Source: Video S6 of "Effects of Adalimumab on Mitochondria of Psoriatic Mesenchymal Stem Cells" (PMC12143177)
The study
The authors isolate mesenchymal stem cells from skin biopsies of psoriatic patients and healthy controls, treat some patient cells with the anti-TNF-alpha antibody adalimumab, and examine mitochondrial shape and function with and without added stress.

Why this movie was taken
It shows patient cells not given adalimumab, exposed to 200 µM hydrogen peroxide (1 h according to the caption) to mimic oxidative stress. Cells were transfected with mito-cherry, a fluorescent protein targeted to mitochondria, shown here in grey. Single panel, epifluorescence on a Nanolive 3D Cell Explorer, 60X, maximum-intensity projection. The printed clock runs from 0 to 76 min; the paper states acquisition every 2 min, but the file has 20 frames, so about 4 min apart. The exact moment of peroxide addition is not stated. Scale bar 10 µm.

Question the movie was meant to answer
What do the shape and connectedness of the mitochondria do over time in a patient cell exposed to hydrogen peroxide?

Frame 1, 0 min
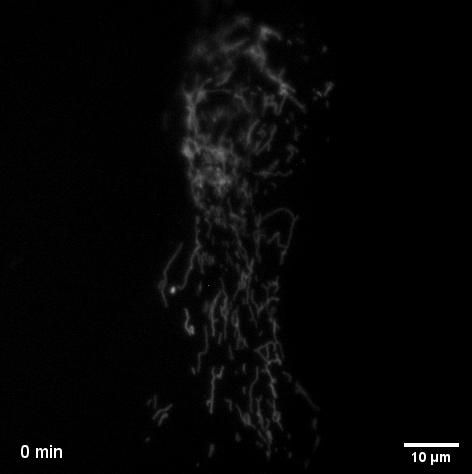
This is a mesenchymal stem cell from a psoriatic patient's skin, not given adalimumab, seen only through mito-cherry, which marks where the mitochondria are but does not report their membrane potential. Mitochondria normally keep remodelling: mitofusins and OPA1 fuse them, DRP1 cuts them, and motors carry them along microtubules. Hydrogen peroxide crosses membranes and oxidises proteins and lipids; in other cells strong doses tip this balance toward fission and OPA1 cleavage, leaving short rods or swollen spheres, while milder stress can instead promote fusion. The test is which way this cell goes.

At 0 min the network is still largely tubular. Through the cell's narrower stretch, thin mitochondria several micrometres long run mostly along its long axis, probably following microtubules, and some branch or close into loops. In the broader region they crowd around a dim rounded area that is probably the nucleus, where overlap in the projection hides individual connections. The network is not fully continuous: short, separate pieces lie among the tubules and toward the cell edges, and one compact bright body sits beside a long filament. Because the time of peroxide addition is unknown, these fragments could be this cell's normal state or early stress, so this is a starting point, not a proven untreated baseline.

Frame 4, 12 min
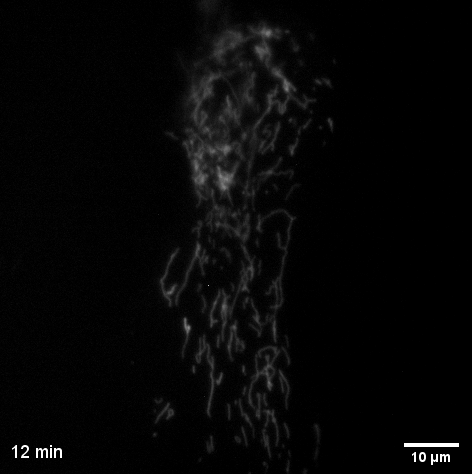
The mitochondria are remodelling in both directions over these 12 min, with no cell-wide collapse into spheres. Beside the probable nucleus, a convoluted cluster becomes continuous by 8 min with a tubule that already lay just ahead of it, making an arm of about 8 µm that at 12 min appears to run on toward the narrow stretch. The arched mitochondrion below it also lengthens along the cell edge as its zigzag side branch shrinks to a hook, and in the narrow stretch two separate pieces come to lie end to end as one filament. Mitofusin/OPA1 fusion or pulling along microtubules could explain this, though overlap in the projection can mimic joining. Farther down, parts of the network look more broken into short parallel rods, so fission or separation probably continues there.

The compact bright body noted at 0 min becomes a short angled piece by 4 min, so it was more likely a curled or end-on tubule than a lasting swollen mitochondrion. By 12 min its end meets the long filament beside it, which now looks branched. So far, then, the peroxide has not stopped mitochondrial movement or reshaping.

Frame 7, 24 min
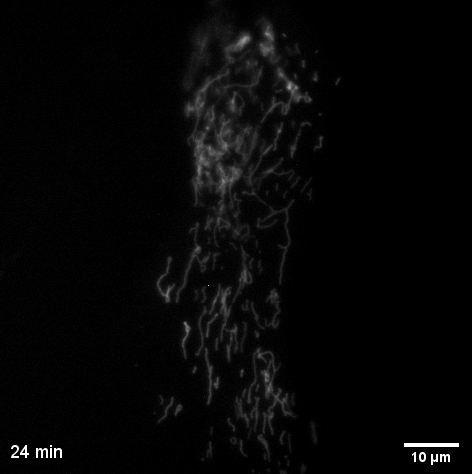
The mitochondria keep joining and separating, so connections made under peroxide are short-lived rather than adding up to a fused network. The long arm noted at 12 min no longer reaches past the perinuclear mass by 16 min, though about 7 µm of it remains attached to its cluster, so its far part was broken off, moved away or lost from focus. Meanwhile the arched mitochondrion at the cell edge folds, and by 20 min it meets a tubule from the perinuclear mass at a branched junction that persists at 24 min, which suggests fusion, though crossing could look alike. Its lower end loses continuity between 20 and 24 min, probably by DRP1-driven fission.

Beside the probable nucleus, a tubule looks beaded and joined to its neighbour at 20 min, then is detached by 24 min. At the periphery, a bent rod seems to curl into a ring at 20 min and reopen. Ring forms are known in oxidative stress, but this one is reversible. Short rods remain common in the narrow stretch, without general swelling.

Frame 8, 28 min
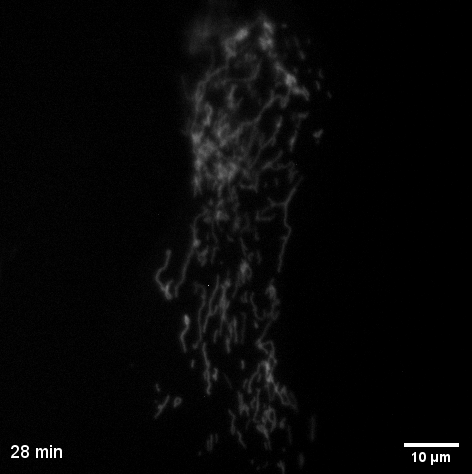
The network keeps trading connections rather than drifting toward fragments. The junction where the arched mitochondrion met the perinuclear tubule has come apart: only a stub remains on the arch side, while the tubule ends as a kinked piece nearer the mass. That fits fission at or near the branch point, or a crossing that slid apart, so the fusion suggested earlier was brief at best. The arch's free arm meanwhile grows from about 2.5 to 5 µm, perhaps by fusing end to end with the short rod that lay just ahead of it.

The arm beside the probable nucleus that had lost its far part by 16 min, coming from the cell's upper edge, again appears continuous with the perinuclear mass, so the same site may be reconnecting. In the narrow stretch a tubule bridges two previously separate clusters. Focus is softer here, so some joins may be overlap. The bent peripheral rod is compact again. A small looped fragment elsewhere at the periphery, already curled into a ring with a short tail by 12 min, keeps that shape, so curling can last locally without general swelling.

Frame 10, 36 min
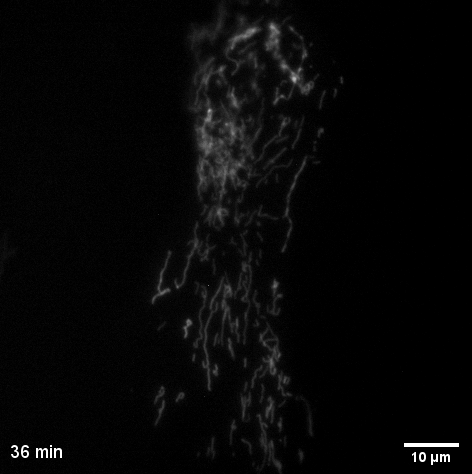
The network is still swapping partners: several links made by 28 min are lost while others form, so fission has not overtaken fusion across the cell. The tubule from the upper edge that looked continuous with the perinuclear mass has a free end by 32 min and folds into a short, looped piece by 36 min. The bridge between the two clusters in the narrow stretch is also gone. Fission or sliding apart could explain both, but focus is sharper now, so those earlier joins may have been overlap.

Meanwhile the kinked piece beside the arched mitochondrion reaches the arch by 32 min, and at 36 min is touching or nearly so. The arch loses its old stub and straightens, its free arm reaching about 10 µm. Other tubules join end to end into a filament of roughly 20 µm, probably by fusion along a shared microtubule track. A peripheral rod straightens, then curls again, while the small ring-like fragment persists, so curling is not always quickly reversed.

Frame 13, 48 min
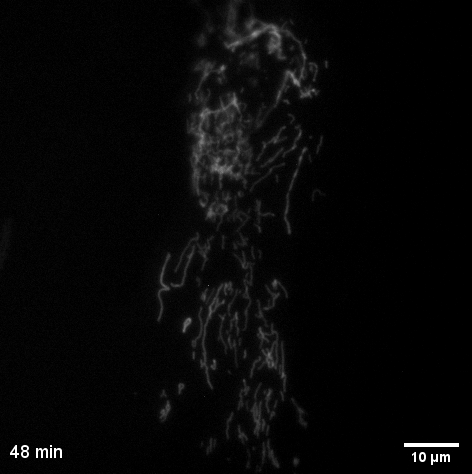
The mitochondria still extend, link and separate, so about 48 min into the recording this cell has not tipped into general fragmentation. Beside the perinuclear mass, the long edge mitochondrion loses contact with a side tubule by 40 min and briefly carries a short spur on its opposite, outer side. At 44 min its upper end is continuous with a branched, pronged piece, but the prongs are gone at 48 min, when a separate rod lies nearby and its lower tip is shorter. Brief fusion with a peripheral rod followed by DRP1-driven fission near branch points could do this, though crossing tubules sliding apart would look similar. Toward the upper edge, a thin extension reaches outward at 40 min, then folds back into a jagged clump by 48 min, probably as motor pulling is lost or reverses.

Other tubules hold or grow: the roughly 20 µm filament in the narrow stretch persists, so not every long mitochondrion is short-lived. The branched mitochondrion on the opposite edge folds, reopens and becomes a smooth, kinked filament of about 14 µm. The bright peripheral rod that curled at 36 min has a rounded head and a tail, and the head is opening into a loop by 48 min. Another small loop also persists, again without widespread swelling.

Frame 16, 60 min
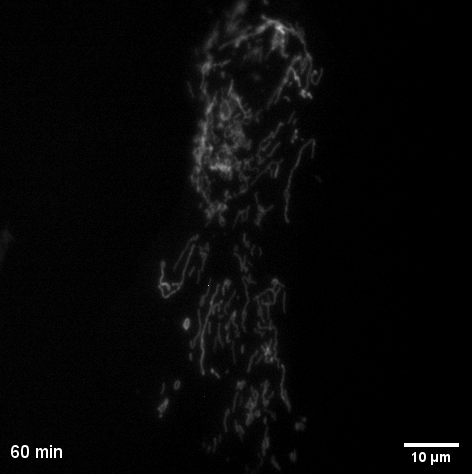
The opposite-edge mitochondrion shows that beading under peroxide need not end in fragmentation. Its smooth 14 µm filament becomes a row of five or six bright beads only about 9 µm long at 52 min, is mostly tubular again at 56 min, then folds against the neighbouring tubule at 60 min, perhaps fusing with it. Its total mito-cherry signal stays nearly the same, so matrix gathered into beads rather than being lost. This fits pearling, in which membrane tension, ion or water shifts constrict a tubule between swollen beads. Actual cutting followed by rapid refusion is less likely, because the beads stayed in line with signal between them.

The long filament in the narrow stretch also gains bright swellings at 52 min and shortens to about 17 µm, but is smooth again by 60 min, so two distant mitochondria beaded and recovered together. Another tubule beside the perinuclear mass looks beaded at 56 min and is a short row of dots by 60 min, so it may be fragmenting or only pearling. The bright peripheral loop has drawn in its tail by 60 min and is now a rounded body about 2.4 µm long with a dimmer centre. The long edge mitochondrion persists and gains a hooked upper end. Beading is therefore local so far, without cell-wide collapse.

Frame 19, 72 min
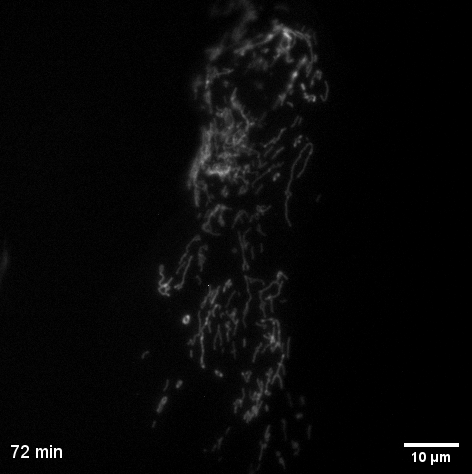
Beading now spreads to mitochondria near the upper edge and in the narrow stretch, yet the cell still has long tubules late in the recording. Near the upper edge, a fairly smooth oblique tubule gains a bright bead by 64 min and is a row of swellings by 72 min, while its neighbour straightens, bends and ends as separate short bright pieces. In the narrow stretch, the long filament, smooth at 60 min, carries bright swellings again by 72 min and is clearly continuous for only about 8 to 10 µm. Pearling, perhaps leading to fission, fits both. The short row of dots seen beside the perinuclear mass at 60 min looks rod-like at 64 min and clumped again by 68 min, so it was probably pearling, not finished fragmentation.

The long edge mitochondrion's hook grows from about 3 to 6 µm by 64 min and then holds, perhaps after fusion or motor pulling. The opposite-edge mitochondrion separates from its neighbour, so any fusion was brief, and then folds into a compact clump. The bright peripheral loop stays a tailless ring-like body about 2 µm long, a form known under oxidative stress, while the smaller looped fragment, still open at 64 min, has condensed into two bright dots.

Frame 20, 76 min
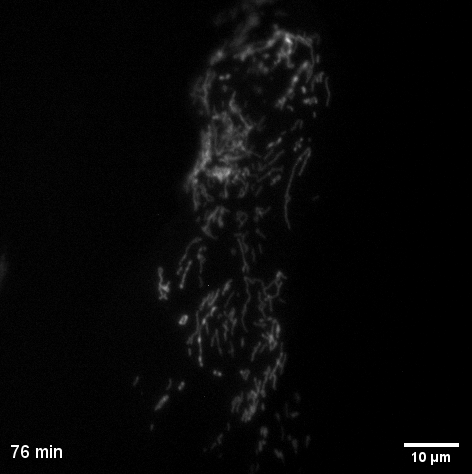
The final 4 minutes bring more local beading and breakage, but the cell still ends with a mixed network rather than general fragmentation. A side branch near the upper edge is replaced by two bright beads apart from its parent tubule, which suggests fission after constriction, though the link may have gone out of focus. A fairly smooth rod beside the perinuclear mass becomes two beads, and the nearby row of swellings splits into separate pieces, so some beading there may now be leading to fission. In the narrow stretch, the long filament shows bright beads about 4 µm apart, with dim tubule still between some of them.

Other mitochondria hold or reverse: the long edge mitochondrion keeps a hook of about 5 µm, a curled one near the upper edge straightens, and the peripheral ring persists. Below the perinuclear mass, a tubule that was looped at 64 to 68 min and opened into an arch at 72 min closes into a ring again. Over 76 min, then, fission-like events have not overwhelmed reconnection. Without an untreated comparison here, the late beading cannot be attributed to peroxide alone. In skin fibroblasts carrying orange-red-excited mitochondrial dyes, imaging light alone produced reversible beading with the membranes still intact [PMC11853634], so imaging light could contribute.

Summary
Mitochondria form a dynamic network: mitofusins and OPA1 fuse it, DRP1 divides it, and motors pull it along microtubules. Peroxide can push the balance toward fission, so shape is the readout here; mito-cherry does not report membrane potential. At 0 min this psoriatic cell, not given adalimumab, held mostly thin, partly branched tubules, with separate short pieces already present. By 24 min mitochondria had extended, joined and separated, including a branched junction between the arched edge mitochondrion and a perinuclear tubule that was gone by 28 min. One tubule already looked beaded at 20 min. By 36 min the edge mitochondrion had straightened and others aligned into a filament of about 20 µm, so elongation, probably by fusion, still occurred. At 52 min two distant filaments beaded, one shortening from about 14 to 9 µm without losing signal, and both were mostly tubular again by 56–60 min. By 72–76 min beads had spread near the upper edge and in the narrow stretch, and some had separated. Long tubules, short rods and a ring remained at 76 min. Remodelling continued throughout, with more local fragmentation late.

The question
The mitochondria stayed a mixed, partly connected population that kept exchanging contacts; they neither collapsed into general fragments nor fused into one network. Long tubules persisted or formed up to 36 min, and the hooked edge mitochondrion stayed long to the end. The late shift is modest: mean continuous length fell from about 3.3 µm over the first 28 min to 2.9 µm over 60–76 min, and small rounded pieces rose from about 14% to 21%. Small loops were present from the first 8–24 min, so ring forms are not a late response. In the study's recording of healthy-donor cells under the same peroxide, mitochondria broke widely into short rods and dots by about 30 min, and the same measure falls there from about 2.3 to 1.7 µm, so this patient cell fragmented less. With one recording of each, that is a lead, not a group difference. The movie answers the descriptive question partly. Overlap around the nucleus hides connections, changes of focus can mimic breaks or joins, and 4 min steps miss brief events. It cannot show that peroxide caused the changes: it is one cell, the time of addition is unknown, there is no untreated comparison, and imaging light may add stress.

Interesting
1. The opposite-edge mitochondrion and the long filament in the narrow stretch beaded together at 52 min and were mostly tubular by 56–60 min. This could be reversible pearling, from calcium, osmotic or tension changes, rather than fission; a recent review describes pearling as often reversible, inducible by calcium within seconds and able to occur without the fission machinery [PMC13627768]. Light is a rival cause: in skin fibroblasts, exciting red mitochondrial dyes alone gave reversible beading [PMC11853634]. Confidence in reversibility is moderate to high, in its cause low. Imaging every few seconds with matrix and outer-membrane markers, a calcium sensor and DRP1 inhibition, at several light doses with and without peroxide, would separate these.

2. A peripheral rod that was straight at 32 min curled at one end by 36 min, opened into a loop with a tail by about 48–52 min, and was a tailless ring-like body from about 60 min to the end. Its curled tip may have fused back onto its own shaft, or it may have lost its microtubule attachment. It may also not be a true ring: uncoupled mitochondria can shorten without fission into indented spheres that look like rings [PMC5762872]. The shape change is fairly certain, its cause is not. Microtubule co-labelling, membrane-potential dye and photoactivation of matrix protein would test this.

3. The long edge mitochondrion was still about 15 µm long, plus its hook, at 76 min while mitochondria nearby beaded. Stress sensitivity may differ within one cell, perhaps through microtubule anchoring, local DRP1 or ER contacts. Confidence is low, because one mitochondrion could persist by chance. Tracking many cells with DRP1, ER and redox reporters, against untreated cells under identical light, would show whether such mitochondria are truly protected.

